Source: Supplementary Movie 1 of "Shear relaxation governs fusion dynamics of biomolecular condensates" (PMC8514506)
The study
The authors use optical tweezers and polystyrene beads to measure the mechanical properties (viscous and elastic moduli, interfacial tension) of four types of phase-separated droplets made from oppositely charged macromolecules, and compare them with how fast droplets fuse. It is an in vitro system; there are no cells.

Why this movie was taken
It illustrates the oscillatory micro-rheology method. The droplets are polylysine:heparin (pK:H; 100 µM each, 1.0 M KCl, with 50 g/L Ficoll70), left about 10 min to settle on a coverslip. The sample contains carboxylate-coated polystyrene beads, 2 µm in diameter. One bead is held by an optical trap near the centre of a large settled droplet and appears as a white spot inside it. The trap is driven back and forth sinusoidally at 1 Hz; amplitudes in these experiments were 0.25 to 1.0 µm. Single panel, apparently brightfield, no fluorescent marker. Scale bar 5 µm; the frame interval is not stated and no clock is printed.

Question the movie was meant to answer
How do the trapped bead and the droplet around it behave while the trap is driven?

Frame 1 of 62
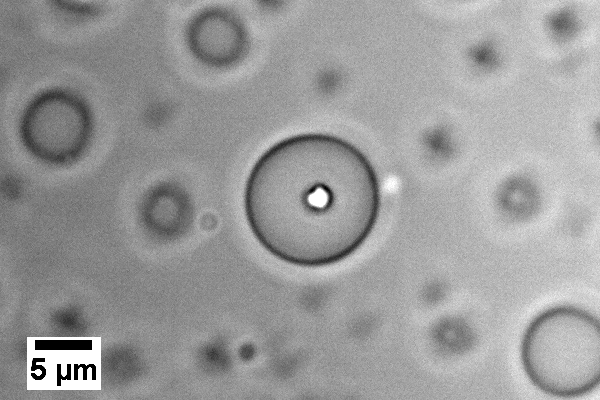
Polylysine, a positively charged polypeptide, and heparin, a highly sulfated polysaccharide, have separated from the salt solution into dense liquid droplets. Their charges attract, and release of small counterions typically helps drive this condensation. The 1.0 M KCl screens those charges, which generally weakens and shortens the contacts between chains so that they can rearrange and flow, while Ficoll probably favours the dense phase by crowding.

The large droplet, about 11 µm across, has a smooth, circular outline and an even interior, as expected when interfacial tension has rounded a fluid, though one still image cannot exclude a soft elastic network. Smaller droplets around it lie in and out of focus, so growth and fusion before the movie have probably left a wide range of sizes and heights.

The 2 µm polystyrene bead sits fully inside the dense phase, within about half a micrometre of the droplet's centre and several micrometres from its visible edge. There it should mainly feel the bulk polymer liquid, although the rim and the coverslip below could add drag. As the trap oscillates at 1 Hz, the polymer network will resist: elastic resistance follows the bead's displacement, viscous resistance its velocity. A single frame cannot reveal whether the bead is already moving, so this serves as the reference position.

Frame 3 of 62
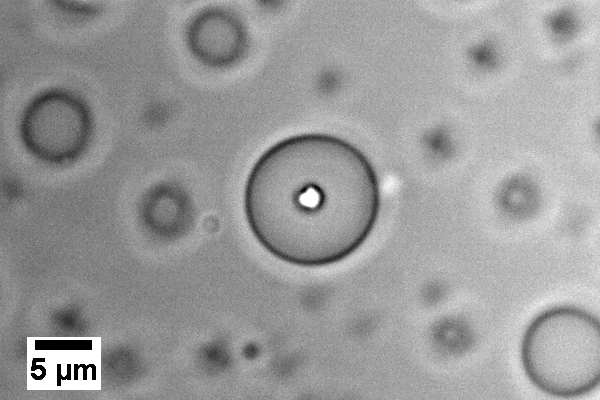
The polylysine:heparin liquid is now yielding to the driven bead. Over two successive steps in the same direction, the bead travels about 0.75 µm, passing from one side of the droplet's centre to slightly beyond it. This steady, directed movement fits part of a trap stroke better than thermal jitter, and falls within the range the stated drive amplitudes allow.

The droplet itself neither follows nor visibly changes shape, so the bead is moving relative to the droplet as a whole. Polymer ahead of the bead is probably displaced around it and fills in behind, while charge contacts between chains stretch, break and re-form. Interfacial tension probably keeps the outline round, and contact with the coverslip may hold the droplet in place. Small particles outside shift by a few tenths of a micrometre in other directions, probably by diffusion in the thinner surrounding solution.

One partial stroke cannot separate viscous from elastic resistance; that requires the bead's lag behind the trap, which is not visible here.

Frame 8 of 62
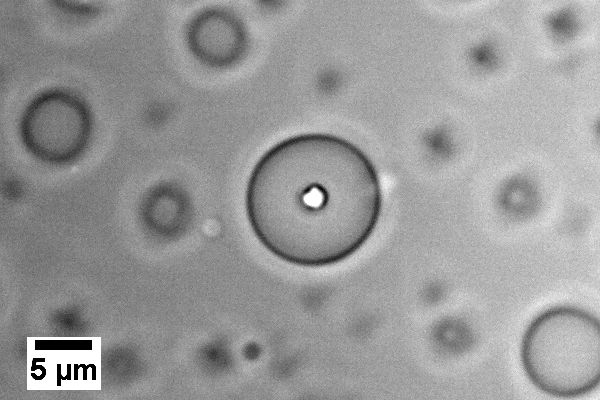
The polylysine:heparin liquid has now been driven through a reversal. The bead continues about 0.35 µm in its original direction, slows almost to a stop, then returns about 0.65 µm to near the droplet's centre. Slow at the turn and fast mid-stroke is what a sinusoidal trap imposes. The outward travel since the movie began is just over 1 µm, but its first step was the largest, so the bead was probably caught near mid-stroke; its amplitude is then about 1 µm, the top of the stated drive range. The polymers must now flow the opposite way around the bead. No wake or cavity is visible behind it, so polymer probably refills its path within the stroke. The return alone doesn't show elastic recoil, because the trap also pulls the bead back.

The droplet stays round but ends about 0.13 µm farther along the return direction, while its neighbours stay put. It starts to move as the bead slows and turns. That fits viscous drag on a droplet tethered to the coverslip: the outward motion probably held it slightly to one side, and the return motion now pushes it to the other. One turn cannot exclude a slow drift of this droplet.

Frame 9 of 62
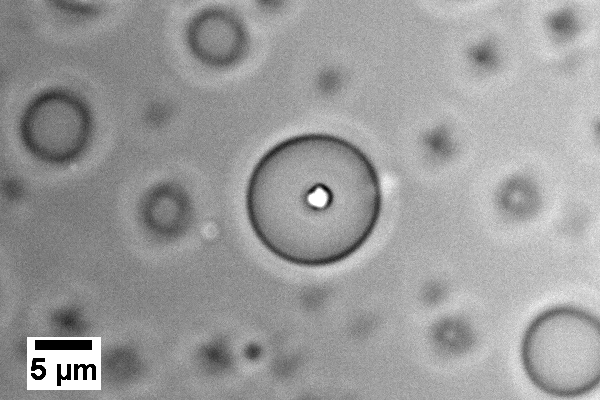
The bead continues its return stroke through the polylysine:heparin liquid, crossing the droplet's centre and ending roughly 0.4 µm beyond it. This one-frame step of about 0.4 µm is as large as the first step on the way out, so within the precision of these images the polymer gives way similarly in both directions. A softened track or lasting deformation from the first pass isn't apparent. With a bead amplitude near 1 µm at 1 Hz, such a step implies roughly 0.07 s per frame and a peak speed near 6 µm/s. Viscous resistance should therefore be near its highest now, while the chains rearrange around the bead.

The droplet keeps its shape and moves only about 0.02 µm further in the bead's direction. A droplet pulled by viscous drag against a tether would sit at its largest displacement when the bead is fastest, so near-stillness here agrees with that reading. Just outside, a small particle shifts slightly the opposite way, which fits diffusion.

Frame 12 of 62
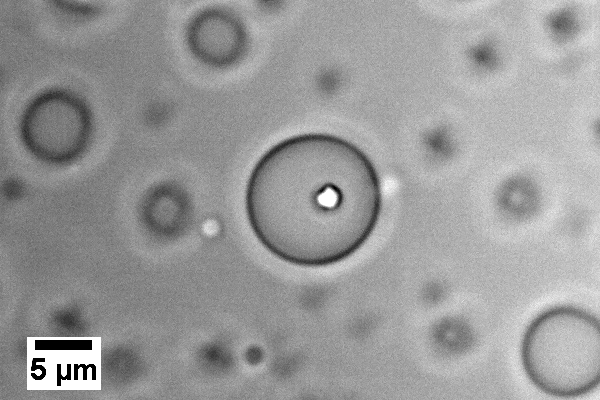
The polylysine:heparin liquid lets the bead complete most of a long return stroke, with chains probably rearranging around it fast enough to keep pace. The bead advances about 0.85 µm more, in steps that shrink from roughly 0.4 to 0.15 µm, so it is nearing a turning point that hasn't yet been reached. This slowing fits the sinusoidal drive and need not mean the polymer is stiffening. Viscous resistance should fall with speed, while any elastic resistance should approach its maximum.

The return already spans about 1.9 µm, which confirms an amplitude near 1 µm; at 1 Hz that means about 0.07 s per frame and a peak speed near 6 µm/s.

Although the bead is now about 1.2 µm off-centre, the droplet does not bulge toward it. It slips back about 0.03 µm, against the bead's motion, while still displaced in the return direction. That is what a tethered droplet should do as viscous drag fades, whereas an elastic link would carry it farther as the bead moves out. The shift is small, so the inference is modest. Interfacial tension probably keeps the outline round.

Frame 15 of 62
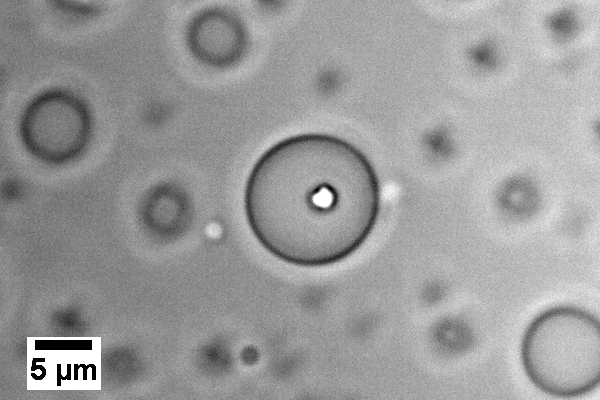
The polylysine:heparin liquid is now being sheared the opposite way, because the bead has passed its turning point and begun another outward stroke. The bead pauses, moving less than 0.1 µm, then retraces about 0.45 µm toward the droplet's centre with no sign of sticking. At the pause, viscous resistance should have fallen close to zero, leaving any elastic pull at its largest; the trap's own reversal explains the return equally well. The two turns lie between seven and eight frames apart, which supports the near 1 µm amplitude and about 0.07 s per frame.

The droplet, still round, shifts about 0.1 µm in the bead's new direction while neighbouring droplets stay put. This opposes the shift at the first turn, so the droplet is being rocked rather than drifting one way. It is already moving outward while the bead is only starting to turn, as expected when viscous drag, which follows the bead's velocity, pulls on a tethered droplet. Free particles outside wander 0.3–0.5 µm in differing directions, probably by diffusion, whereas the trapped bead stays on its line.

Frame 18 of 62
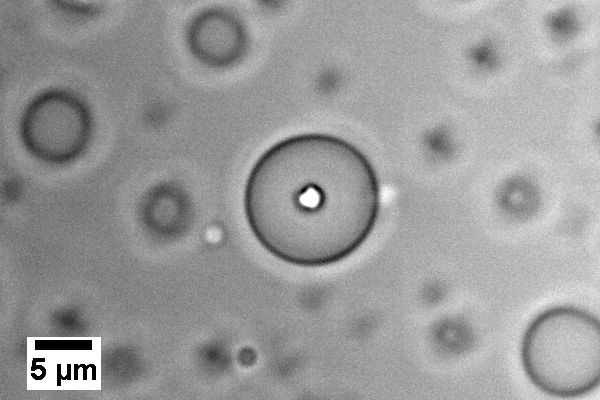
The polylysine:heparin liquid is now in the fast part of this outward stroke, when viscous resistance should be near its highest. The bead makes three steps of about 0.35–0.4 µm, a total of roughly 1.15 µm, and passes the droplet's centre by about 0.2 µm. These steps match the fast ones of the previous stroke in size, so a second pass over the same path shows no detectable softening or stiffening. Charge contacts probably re-form quickly enough that the polymer keeps little memory of the last pass, although the trap's control of the bead could hide modest changes.

The droplet's rim stays round and moves only about 0.02 µm while the bead moves over fifty times as far. A tethered droplet under viscous drag should do this, holding near its full outward displacement while the bead is fast; one following the bead's position should have moved steadily with it. Most of the flow is probably absorbed by shear within the droplet. Outside, loose particles wander about 0.3 µm, including one beside the rim that moves slightly toward it, probably by diffusion.

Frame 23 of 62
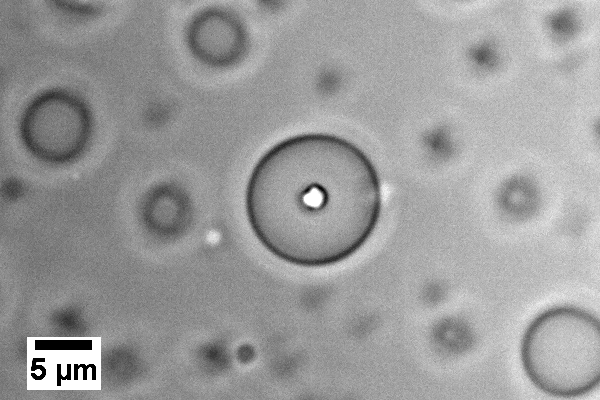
The polylysine:heparin liquid has now been carried through a full drive cycle, and it lets the bead turn where it turned before. The bead slows over about 0.35 µm, reverses roughly 0.6 µm past the droplet's centre, then speeds back about 0.65 µm to the centre. Three turns spaced seven to eight frames apart, with a stroke near 1.9–2 µm, fit the 1 µm amplitude. The stroke's midpoint therefore lies about 0.35 µm off-centre, so viscous resistance in my last note peaked before the bead reached the centre.

The repeatable path suggests chain contacts re-form within a cycle, though the trap also enforces it.

The droplet stays round but shifts about 0.13 µm in the return direction, while neighbouring droplets stay put. Over the whole cycle it has rocked through about 0.16 µm, ahead of the bead by roughly a fifth of a cycle, close to in step with bead velocity. A mainly elastic polymer on a passive tether would make the droplet move with the bead's position or behind it, so viscous drag probably dominates the coupling. A particle at the rim now slightly overlaps it; contact or mere depth overlap can't be distinguished.

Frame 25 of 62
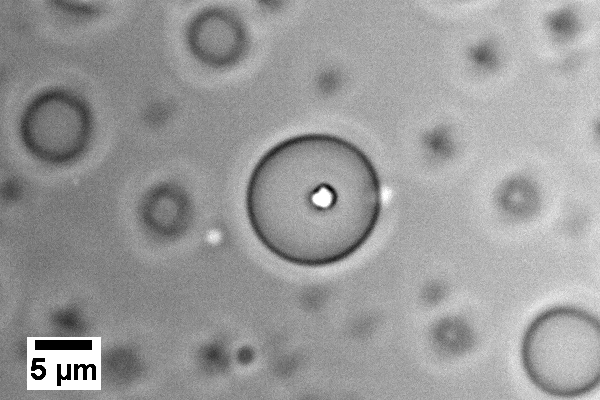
The polylysine:heparin liquid is now in the fast middle of this return stroke, where viscous resistance should peak. The bead makes two steps of about 0.4 µm, leaving the droplet's centre, passing the stroke midpoint inferred earlier at about 0.35 µm, and ending roughly 0.7 µm off-centre. A 1 µm, 1 Hz drive predicts steps of that size at 0.07 s per frame, so the polymer shows no visible change in how it gives way after more than a full cycle.

The droplet stays round and shifts only about 0.02 µm in the bead's direction, reaching the same return-side displacement as one cycle earlier. A tethered droplet pulled by viscous drag should hold still here, at the limit of its swing, because the drag changes little while the bead's speed is near its peak. Most of the bead's motion is probably taken up as shear inside the droplet.

The particle at the rim stays beside it, moving about 0.2 µm along the edge without visibly denting it, so loose adhesion and chance proximity both remain possible.

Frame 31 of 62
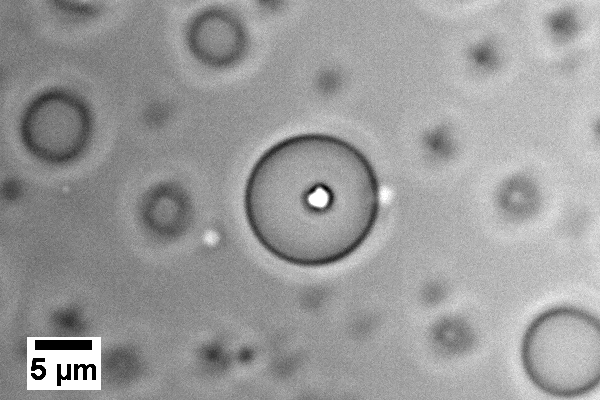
The polylysine:heparin liquid again reverses its flow around the bead, with no sign of stiffening or capture. The bead goes about 0.5 µm further along the return stroke and stalls for one step about 1.3 µm off-centre, where it turned a cycle earlier. It then heads back, its steps growing to about 0.4 µm, and ends about 0.6 µm off-centre. This turn comes about fifteen frames after its counterpart, giving roughly 0.067 s per frame. Because the trap dictates the path, repeatability shows no visible lasting damage but does not measure elasticity.

The droplet keeps its shape but shifts about 0.15 µm in the bead's new direction, while neighbouring droplets stay put. It begins to move outward while the bead is still finishing its return stroke, and has crossed its own rest position one frame after the bead has turned. The same shift followed the earlier turn of this kind, so this is a regular rocking. Its lead over the bead fits viscous drag on a tethered droplet; a direct pull of the trap on the droplet should instead keep step with the trap, which the bead appears to follow closely.

The particle at the rim jiggles along the edge without clearly following it, so firm adhesion is less likely.

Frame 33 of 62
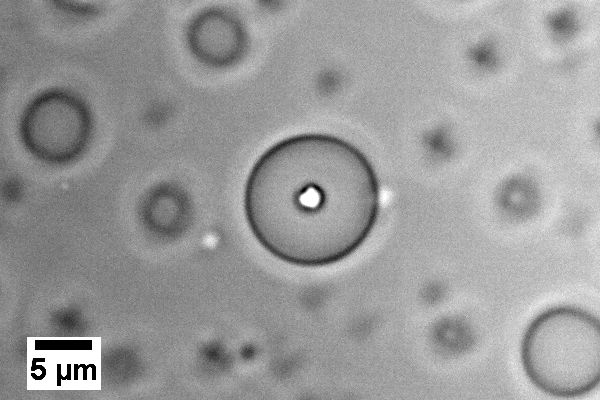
The polylysine:heparin liquid is in the fast middle of another outward stroke, with the chains shearing and rearranging around the bead near peak speed. The bead takes two steps of about 0.35–0.4 µm, covering roughly 0.75 µm from about 0.6 µm on one side of the droplet's centre to just beyond it. It thus crosses the stroke midpoint early in the interval. Step size matches the same pass one cycle ago, so the polymer shows no visible softening or stiffening, though the trap's control could mask a modest change.

The droplet keeps its round outline and moves only about 0.01 µm, holding near the outward limit of its swing. If it simply followed the bead's position, rocking about 0.15 µm per 1.9 µm stroke, it should have moved about 0.06 µm here. The stillness fits viscous drag on a tether better.

The particle at the rim moves about 0.2 µm along the edge, across the bead's line, which fits diffusion better than towing.

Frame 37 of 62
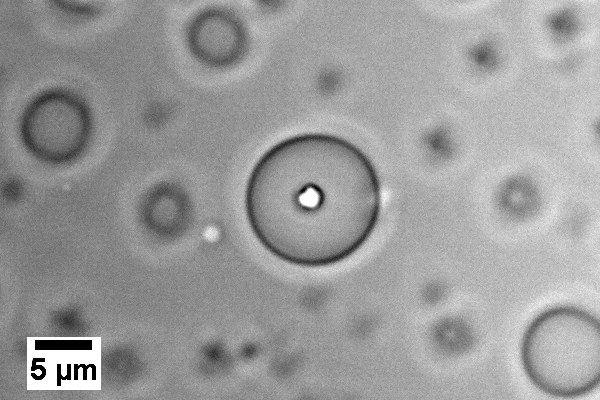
The polylysine:heparin liquid goes through another flow reversal, and the bead turns where it turned a cycle ago. It slows over about 0.35 µm, reverses roughly 0.6 µm past the droplet's centre, then accelerates back about 0.3 µm. The return of the same turning point about fifteen frames later shows no visible drift in how the polymer yields, although the trap largely sets this.

The droplet stays round but shifts about 0.1 µm in the return direction, mostly around and after the turn, while its neighbours stay put. A droplet tethered to the coverslip and pulled by viscous drag is displaced roughly in proportion to bead speed, so it should shift most around the turns, where that speed changes fastest, as it does here.

The particle at the rim dims and slightly overlaps the edge, so it is probably moving in depth; wetting or entry isn't shown. Another loose particle wanders about 0.6 µm across the bead's line, consistent with diffusion.

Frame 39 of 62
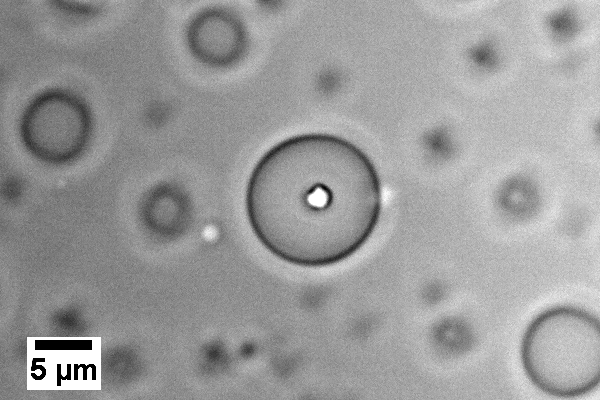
The polylysine:heparin liquid is again being sheared near its peak rate as the bead speeds through the middle of the return stroke. The bead takes two steps of about 0.4 µm, crossing from about 0.35 µm short of the droplet's centre to about 0.35 µm beyond it, at the stroke midpoint. It occupied nearly this position on the first return, two cycles ago, and now steps equally far. The polymer therefore shows no visible cumulative change, although a strong trap could conceal modest softening.

Matching these passes again puts the cycle at fifteen frames, so about 0.067 s per frame.

The droplet stays round and shifts about 0.05 µm in the bead's direction, reaching nearly the same return-side displacement it had two cycles ago. The rocking is therefore as repeatable as the bead's path, while most motion is probably taken up by shear inside the droplet.

The particle at the rim moves about 0.1 µm along the edge and hardly changes its distance from it, which argues against entry.

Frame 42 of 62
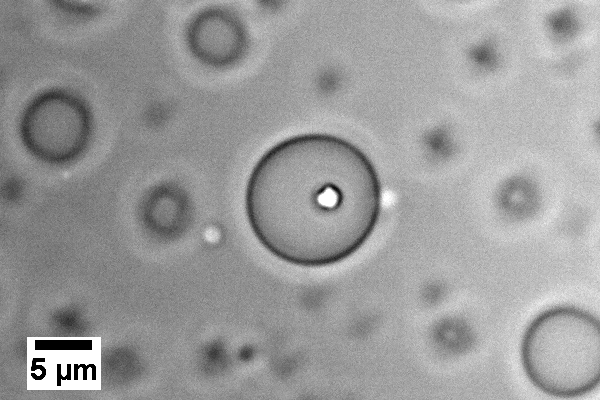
The polylysine:heparin liquid is being sheared more slowly as the bead nears the end of its return stroke, so viscous resistance should be falling while any elastic resistance builds. The bead advances about 0.9 µm in steps shrinking from roughly 0.4 to 0.2 µm, ending about 1.3 µm off-centre without yet reversing. It slowed in the same way to about the same place two cycles earlier, thirty frames ago. That supports the fifteen-frame cycle and shows no visible cumulative change in the polymer, although the trap largely dictates this path.

The droplet stays round and slips back about 0.03 µm against the bead's direction, as it did at this stage two cycles earlier. A tethered droplet pulled by viscous drag should relax backward like this as the bead slows, whereas an elastic pull alone should still be dragging it outward with the bead.

The particle at the rim moves about 0.4 µm along the edge and slightly outward, becoming sharper and brighter. It therefore probably changed depth by diffusion, with no sign of wetting or entry.

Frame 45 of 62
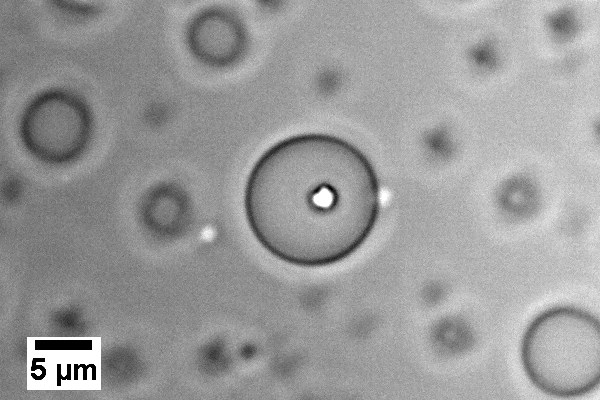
The polylysine:heparin liquid reverses its flow again as the bead begins another outward stroke. The bead stalls for one step about 1.3 µm off-centre, then retraces roughly 0.15 and 0.3 µm, ending about 0.95 µm from the centre. It did nearly the same thirty frames, or two cycles, earlier, so the polymer around this turning point neither traps the bead nor visibly hardens. The smooth start fits the trap's own reversal, so it isn't evidence of elastic recoil.

The droplet stays round and shifts about 0.1 µm in the bead's new direction, while neighbouring droplets stay put. Shifts of this size accompanied the two earlier turns at this end, so the rocking is regular. The droplet is already on the outward side of its rest position while the bead has barely begun its outward stroke, which favours viscous drag on a tether over a pull that follows the position of the trap.

The rim particle moves about 0.3–0.4 µm toward the droplet, and a distant one drifts similarly. A third drifts the opposite way, so diffusion explains these better than a shared flow or towing.

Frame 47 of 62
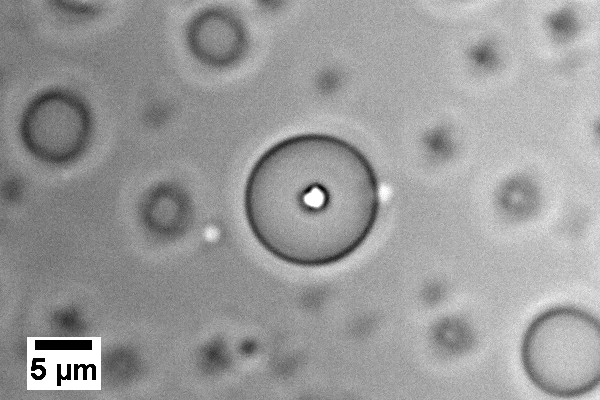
The polylysine:heparin liquid is being sheared near its peak rate, and its chains keep rearranging around the bead without visible delay. The bead takes two nearly equal steps of about 0.4 µm outward, from about 0.95 µm to roughly 0.2 µm short of the droplet's centre, and crosses the stroke midpoint in the second. A 1 µm, 1 Hz drive at 0.067 s per frame predicts a maximum step of about 0.42 µm, so the bead probably follows the trap nearly fully. A strong trap would hide modest changes in the polymer, and any small lag behind it can't be read here.

The droplet stays round and creeps about 0.03 µm outward to the limit of its swing. That is about half of what it should move if it followed the bead's position, and it fits a displacement set mainly by bead speed.

The rim particle slides about 0.4 µm along the edge, while a loose particle on the opposite side moves about 0.3 µm against the bead's direction. Both fit diffusion better than flow dragged by the bead.

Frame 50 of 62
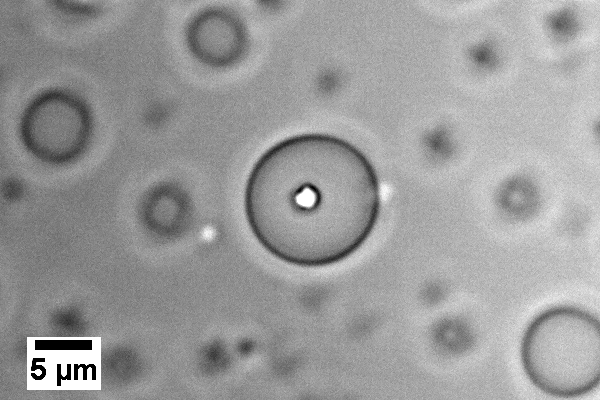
The polylysine:heparin liquid is being sheared more and more slowly as the bead finishes its outward stroke, so viscous resistance should be falling toward zero while any elastic pull nears its maximum. The bead covers about 0.7 µm in steps shrinking from roughly 0.35 to 0.1 µm and ends about 0.6 µm past the droplet's centre, without yet reversing. It turned near this spot about fifteen and thirty frames earlier, so the polymer shows no visible creep, hardening or softening over these cycles, although the trap largely sets the limits of travel.

The droplet stays round and slips back about 0.045 µm, against the bead's motion, while the bead is still moving outward. This is the backward relaxation expected of a tethered droplet as viscous drag fades, and it is seen here at the opposite end of the stroke from before.

The rim particle dims slightly but hardly moves, without entering or denting the droplet. The loose particle on the opposite side moves about 0.3 µm along the bead's direction, having gone against it before, and mostly as the bead slows, so diffusion remains the better explanation.

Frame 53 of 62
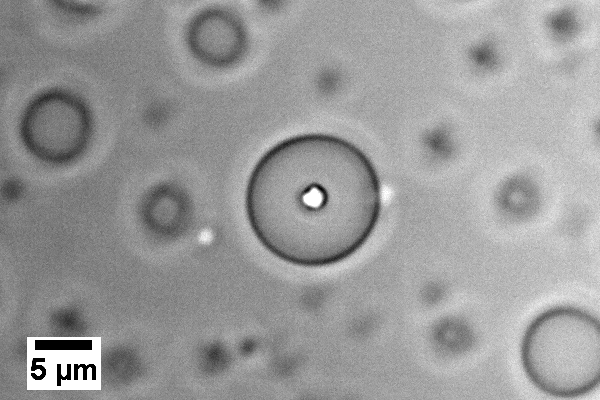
The polylysine:heparin liquid reverses its flow around the bead again, and the polymer releases the bead smoothly as a new return stroke begins. Starting about 0.6 µm past the droplet's centre, the bead takes steps that grow from roughly 0.05 to 0.35 µm and reaches the centre. It stood at nearly the same place thirty frames, or two cycles, ago, so the chains show no visible lasting rearrangement, although the trap largely sets the path. The slow start fits a sinusoidal drive, so elastic recoil isn't needed.

The droplet stays round and shifts about 0.1 µm in the bead's new direction while neighbouring droplets stay put. All three earlier turns at this end brought similar shifts, so the rocking is real. Viscous drag on a tethered droplet explains its timing better than a direct trap pull, because the droplet again runs ahead of the bead.

The loose particle on the opposite side moves about 0.35 µm, now partly against the bead's direction, which again fits diffusion.

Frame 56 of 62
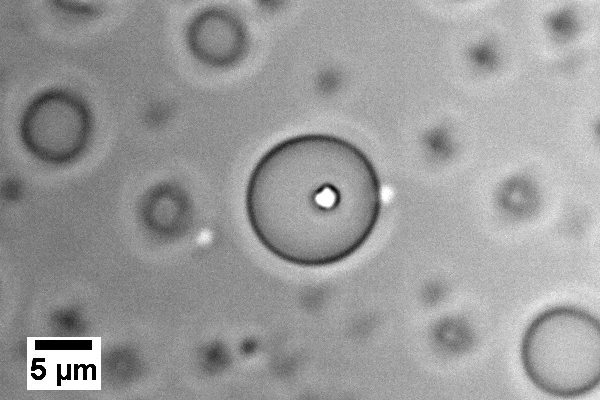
The polylysine:heparin liquid is sheared near its peak rate through the middle of this return stroke, then a little more slowly as the bead moves past the stroke midpoint. The bead steps about 0.4 µm, then about 0.4 and 0.3 µm, going from the droplet's centre to roughly 1 µm beyond it without yet reversing. The chains probably rearrange around it as fast as the trap demands, because no wake remains and its progress fits the earlier return strokes. The trap's control still limits what this says about elasticity.

The droplet keeps its round outline and moves only about 0.01–0.02 µm, staying near the return-side limit of its swing while the bead travels more than a micrometre. Shear inside the droplet probably absorbs nearly all the motion, and the plateau is what a tethered droplet under steady viscous drag should show.

The loose particle and the rim particle both end within about 0.1 µm of where they began, which argues against strong bead-driven flow outside. The rim particle sharpens without entering, probably by changing depth.

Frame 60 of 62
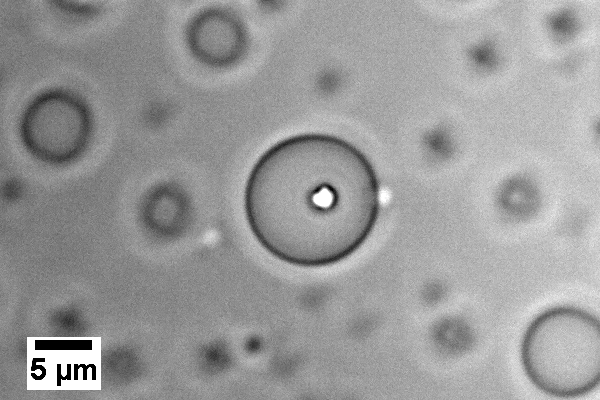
The polylysine:heparin liquid takes the bead through another reversal, showing no sign after about four cycles that its chains are aging or locking together. The bead goes about 0.2 µm further, stalls for one step about 1.3 µm off-centre, then heads back in steps growing from roughly 0.15 to 0.3 µm, ending about 0.9 µm from the centre. It stood at this distance 15, 30 and 45 frames ago. The trap sets the timing, so the match shows no visible lasting damage, not elastic strength.

The droplet stays round but shifts roughly 0.12 µm in the bead's new direction, while its neighbours stay put. Every turn seen at this end has brought a similar shift, with the droplet moving ahead of the bead. Such a lead fits viscous drag on a tethered droplet; a direct trap pull would need the droplet to keep step with the trap, so it is unlikely to be the main cause.

The loose particle opposite moves about 0.5 µm toward the droplet without reversing when the bead does, so diffusion or slow drift explains it better than bead-driven flow.

